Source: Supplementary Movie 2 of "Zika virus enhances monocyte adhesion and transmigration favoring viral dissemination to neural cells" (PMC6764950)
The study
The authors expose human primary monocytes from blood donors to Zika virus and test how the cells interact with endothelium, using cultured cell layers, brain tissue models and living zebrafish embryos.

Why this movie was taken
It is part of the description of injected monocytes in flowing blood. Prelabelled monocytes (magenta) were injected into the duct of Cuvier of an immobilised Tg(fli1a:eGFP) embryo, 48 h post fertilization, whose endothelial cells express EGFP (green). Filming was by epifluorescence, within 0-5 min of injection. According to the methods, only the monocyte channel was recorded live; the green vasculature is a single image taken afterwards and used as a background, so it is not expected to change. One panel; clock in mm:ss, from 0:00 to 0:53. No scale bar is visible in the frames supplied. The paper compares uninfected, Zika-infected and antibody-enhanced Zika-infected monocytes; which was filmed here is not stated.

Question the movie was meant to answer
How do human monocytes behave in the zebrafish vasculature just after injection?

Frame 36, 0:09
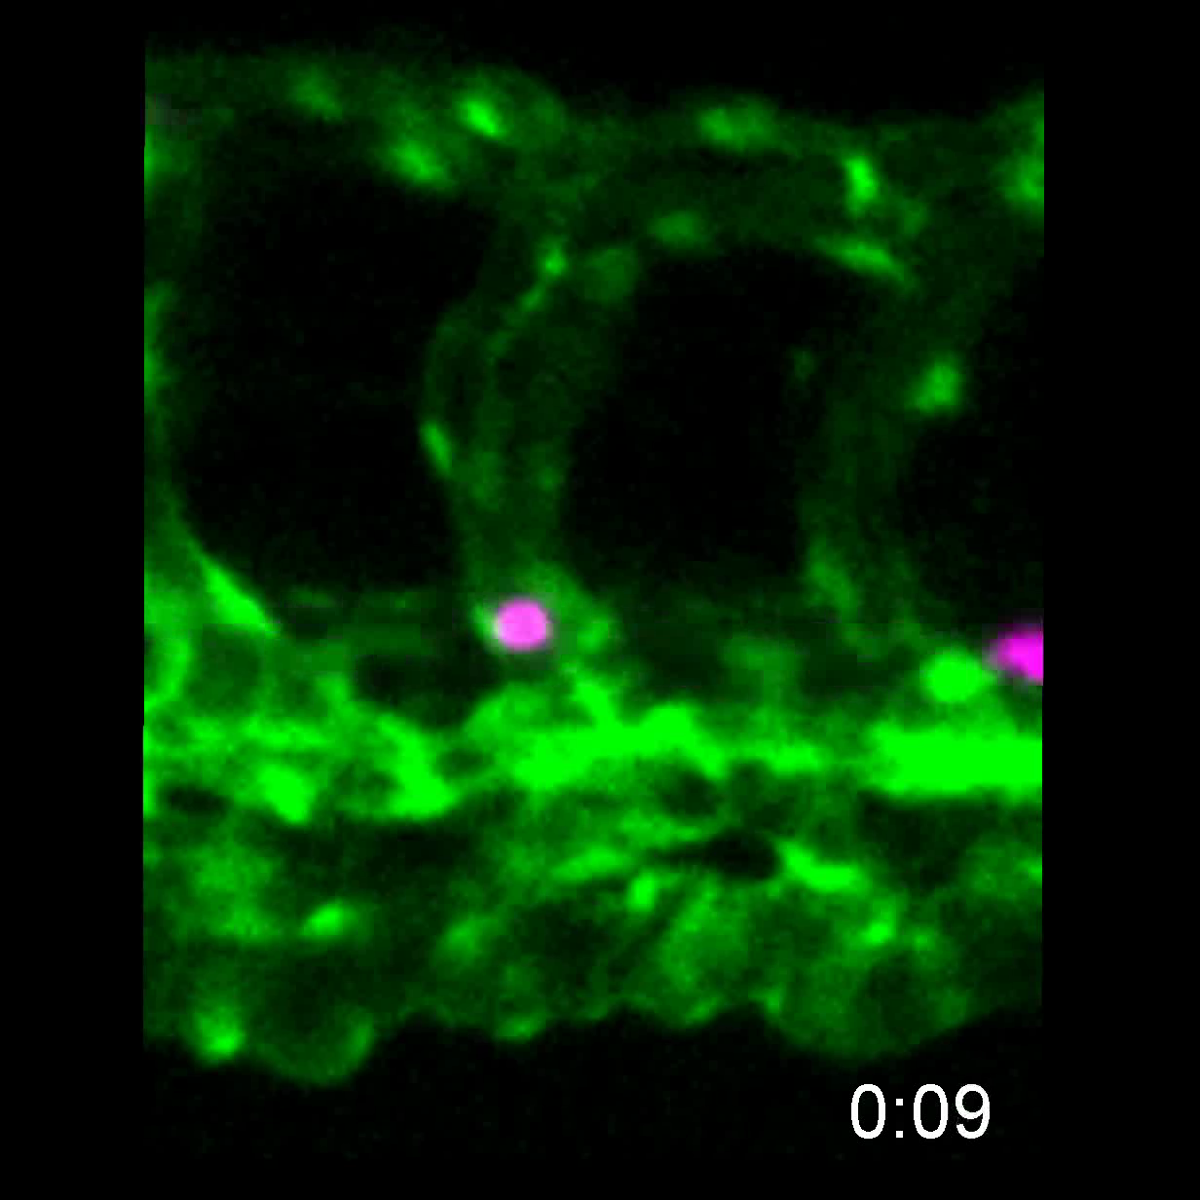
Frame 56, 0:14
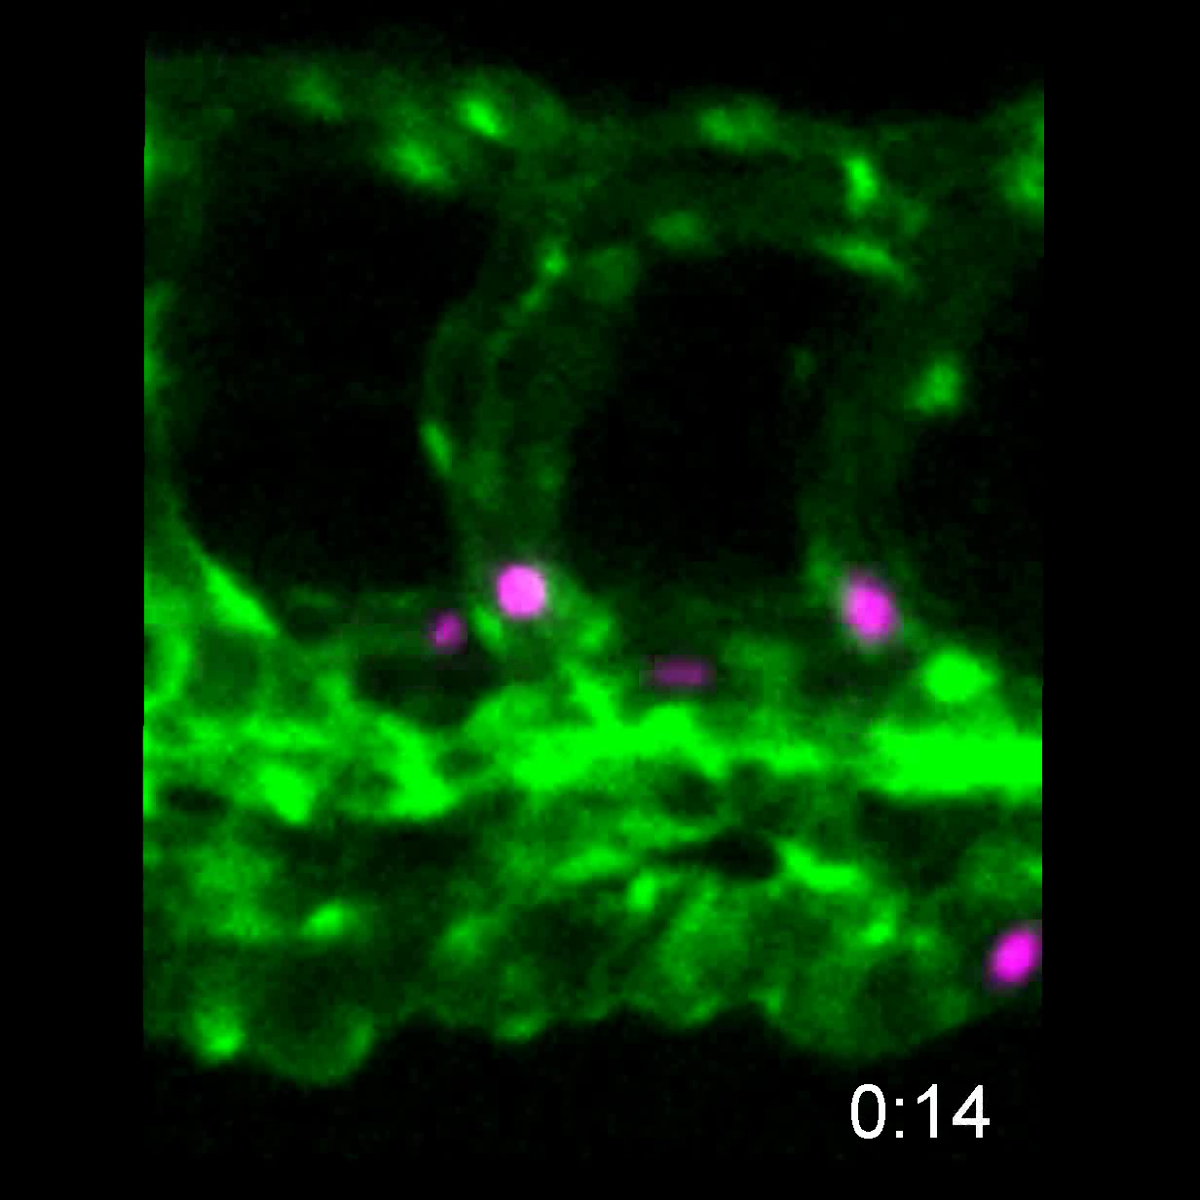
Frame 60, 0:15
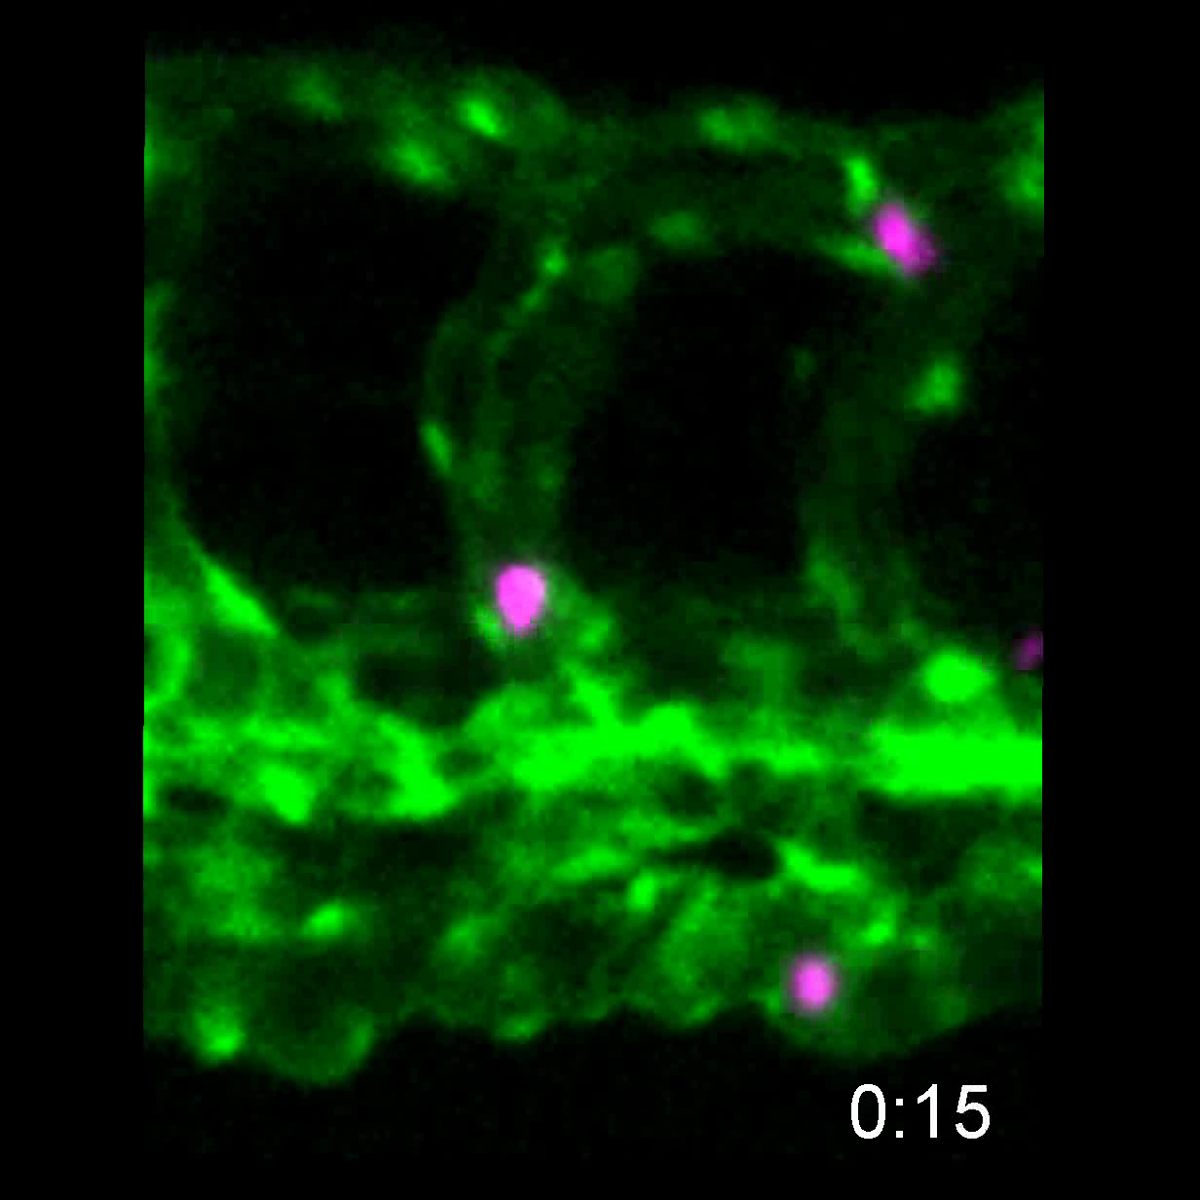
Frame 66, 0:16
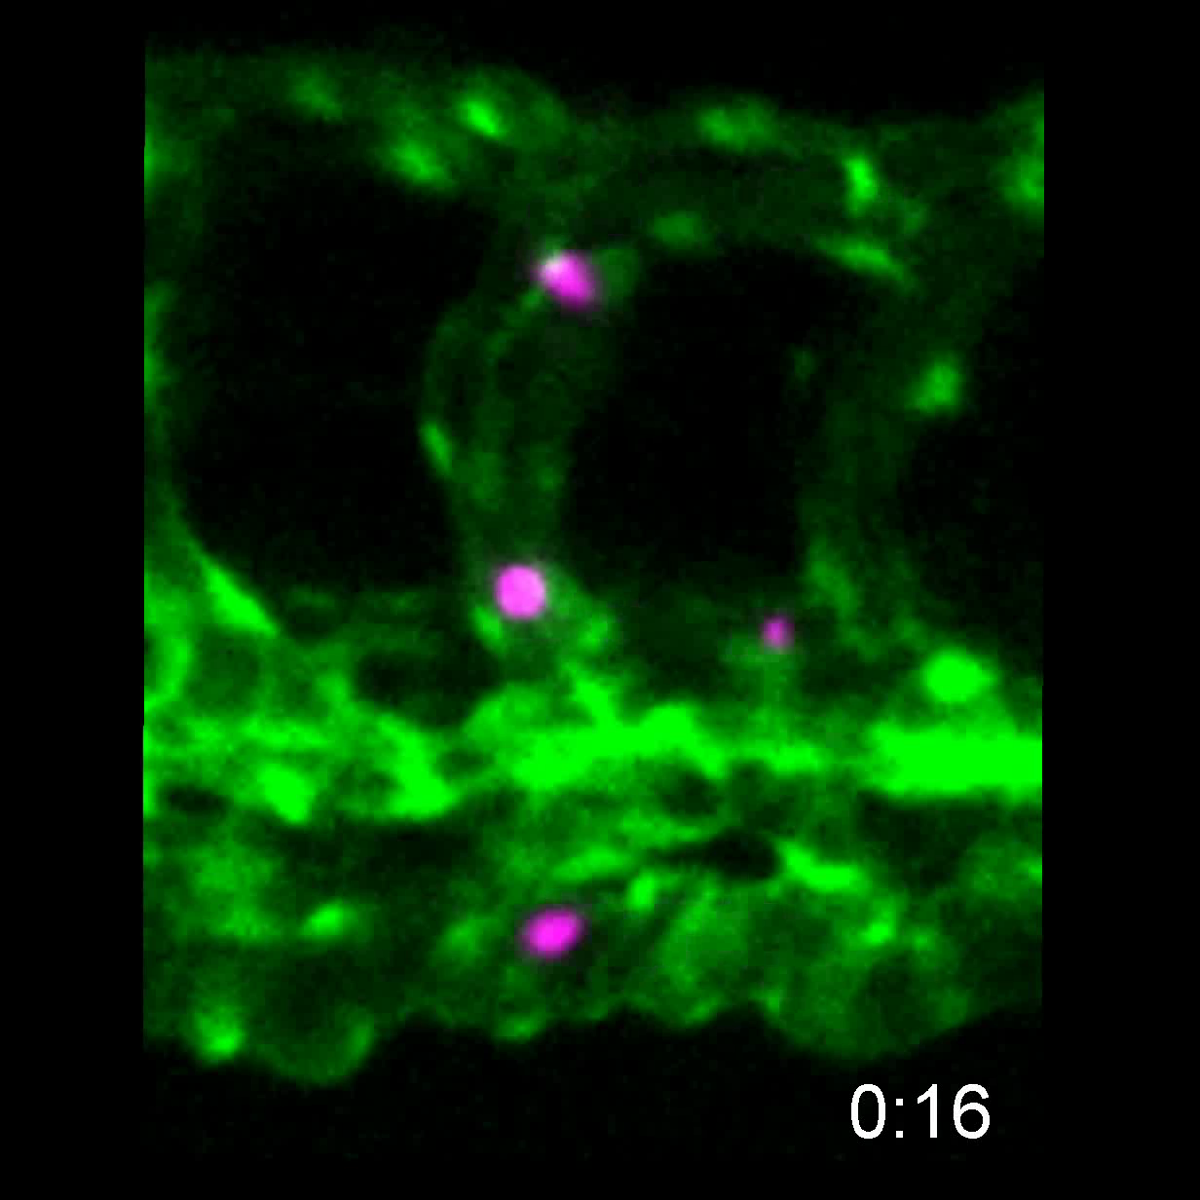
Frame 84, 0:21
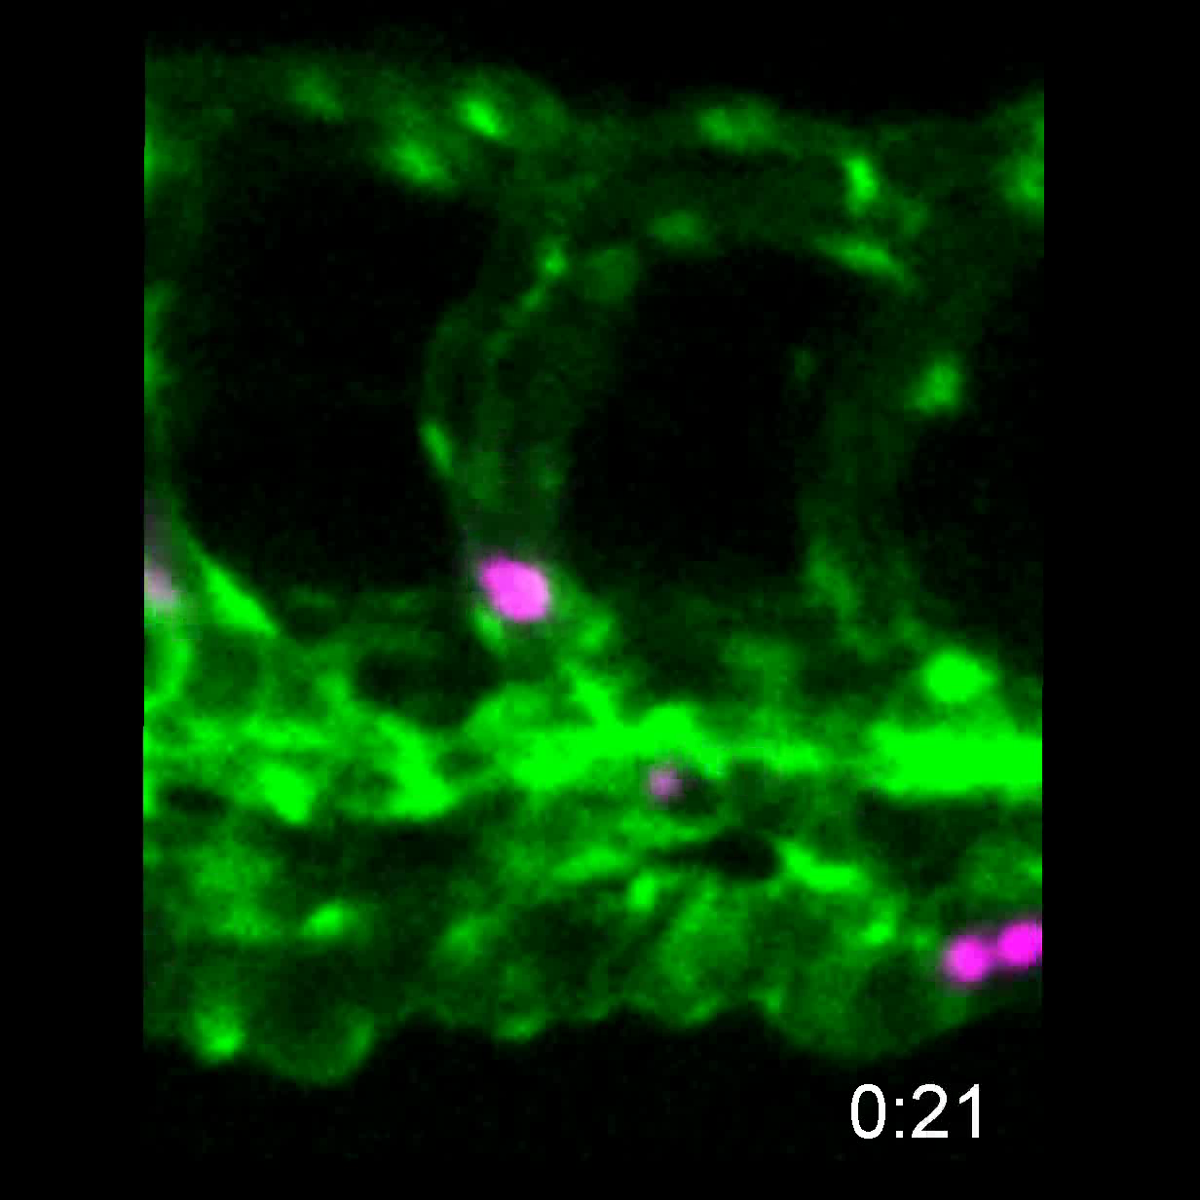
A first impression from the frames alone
Two monocytes reach the same branch mouth from opposite ends of one vessel outline and both park there: possible flow stagnation point in a remodelling three-way vessel. Frames show the third monocyte moving dorsally from the artery into this mouth and stopping. Another monocyte then comes down the same outline from the dorsal vessel and stops at the same spot by about 0:21. Labelled cells climb both neighbouring intersegmental outlines (0:14-0:15 and 0:21-0:22), so the middle outline alone is seen carrying a cell ventrally. Established: around two days many zebrafish intersegmental vessels pass through a stage connected to both artery and vein. Inference: dorsal arterial inflow and ventral flow may meet here, leaving a low-shear pocket that holds round cells without strong adhesion. Ventral flow would also explain the later exit into the artery. The notes mention the three-way link and stalled inflow, but not a stagnation point as the cause of arrest.

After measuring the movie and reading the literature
Two monocytes overlap where one branch vessel begins
In one live zebrafish embryo an injected human monocyte stops at the mouth of a trunk vessel and a second comes down the same vessel outline and stops overlapping it, but the outline appears to be two tubes lying one over the other, so the film does not show opposing flows meeting in one vessel.

First, the limits: this is one event in one fish, and the two deciding tests, depth imaging and red-cell flow in each limb, cannot be run on a flat movie with a static vessel picture.

Human monocytes injected into a two-day zebrafish embryo run along the tail artery and sometimes enter the intersegmental vessels between muscle blocks. The first reader saw two cells reach the mouth of one such vessel from opposite ends and proposed a stagnation point between opposing flows.

The events are real. Cell 1 leaves the artery at frame 36 and settles by frame 44. It rises only about 17 half-resolution pixels, less than its diameter, so it sits at the artery's roof. Cell 2 loops up the right-hand outline, along the dorsal vessel and down the middle outline, touching cell 1 at frame 77. At frames 160-163 a cell leaves for the artery and stops again in the right-hand outline. Its area, 531 px, matches cell 1 (528 px) and not the one that stays (456 px).

The interpretation is not supported. The reader said two overlapping vessels would refute it. A septum divides the middle outline and cell 2 follows the right-hand lumen. For about 18 s the cells overlap far more than round cells at one depth could, and cell 1 barely moves as cell 2 slides over it. This favours left and right vessels seen one over the other. Against that, one fitting method gives cell 1 a 1-3 px shift, cell 1 leaves beside cell 2 as if pushed, saturation hides flattening, and the septum blurs at the mouth itself. A single wide opening remains possible.

Positive evidence for stagnation is thin. The middle outline carried one passage, downward; none went up. One fragment passed under cell 1 and continued, which tests only the artery's edge. Cell 1 stopped again where three of three passages were upward. One descending and several ascending vessels is the ordinary arterial-venous loop, and the paper draws such loops. Why either cell stopped is untested: adhesion, lodging and slow flow all remain.

The paper already shows this event. Fig. 8a 'Stopping' matches frames 35-38, and the 27.77 s panel shows a broader spot that appears to hold both cells although one is described. That is a small caution about an illustration, not about the statistics. Three-way vessels at this age and flow-dependent arrest of tumour cells are known. I found no paper on stagnation trapping of monocytes, and this movie does not show it.

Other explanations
1. One wide mouth or one tube holding both cells, stopped by adhesion or size (about 30%). For: shift of 1-3 px in one fit, cell 1's exit beside cell 2. Against: septum, strong overlap, little displacement at contact.
2. Stagnation point in a three-way vessel (about 7%). For: 1 of 1 middle-outline passages is ventral; cell 2 slows about 70 px before contact; three-way links are common at this age (PMC6737902). Against: 0 objects enter the middle branch dorsally beyond its mouth; 1 fragment passes just under cell 1 in frames 57-62 and goes on downstream, though that tests the artery edge and not the branch interior; cell 1 stops again in the right outline where 3 of 3 passages are upward; cell 2 stays after cell 1 leaves. Slowing may instead be diastole, narrowing or obstruction by cell 1.
3. Display or tracking artefact (under 2%): tracks are continuous and cell sizes are consistent.

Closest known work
PMC6764950 (source, opened): the same cell's arrest is Fig. 8a; no second cell or flow explanation.
PMC8222393 (opened, passages): same injection route and age with tumour cells; reports earlier work that permissive flow allows arrest and that most tumour cells stop at the arterio-venous junction. Differs in cell type and site.
PMC6737902 (opened, passages): most segments pass through lumenised three-way links between aorta, intersegmental vessel and vein. Same anatomy as proposed; no injected cells held.
PMC6294260 (opened, passages): flow turns some of these vessels into veins; no cell arrest.
PMC9251365 (opened, passages): upward tracks assigned to arterial, downward to venous intersegmental vessels, which fits cell 2's loop.
PMC10721208 (opened, passages): trunk flow model; nothing on stagnation arrest in passages read.
Left as new: only that the published example of one stopping cell appears to contain a second cell in its last panel.

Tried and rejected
Brightness addition as a stacking test: useless, saturated. Green change at the overlap: uninformative, static overlay. Joint drift as proof of contact: rejected as specific evidence, since each cell alone also drifts. Physical scale: not derived, as figure panels appear to differ in magnification. Movie 1 as a repeat: no time course. Searches for stagnation or branch-point arrest in zebrafish found no direct match, limited to open-access titles and abstracts.

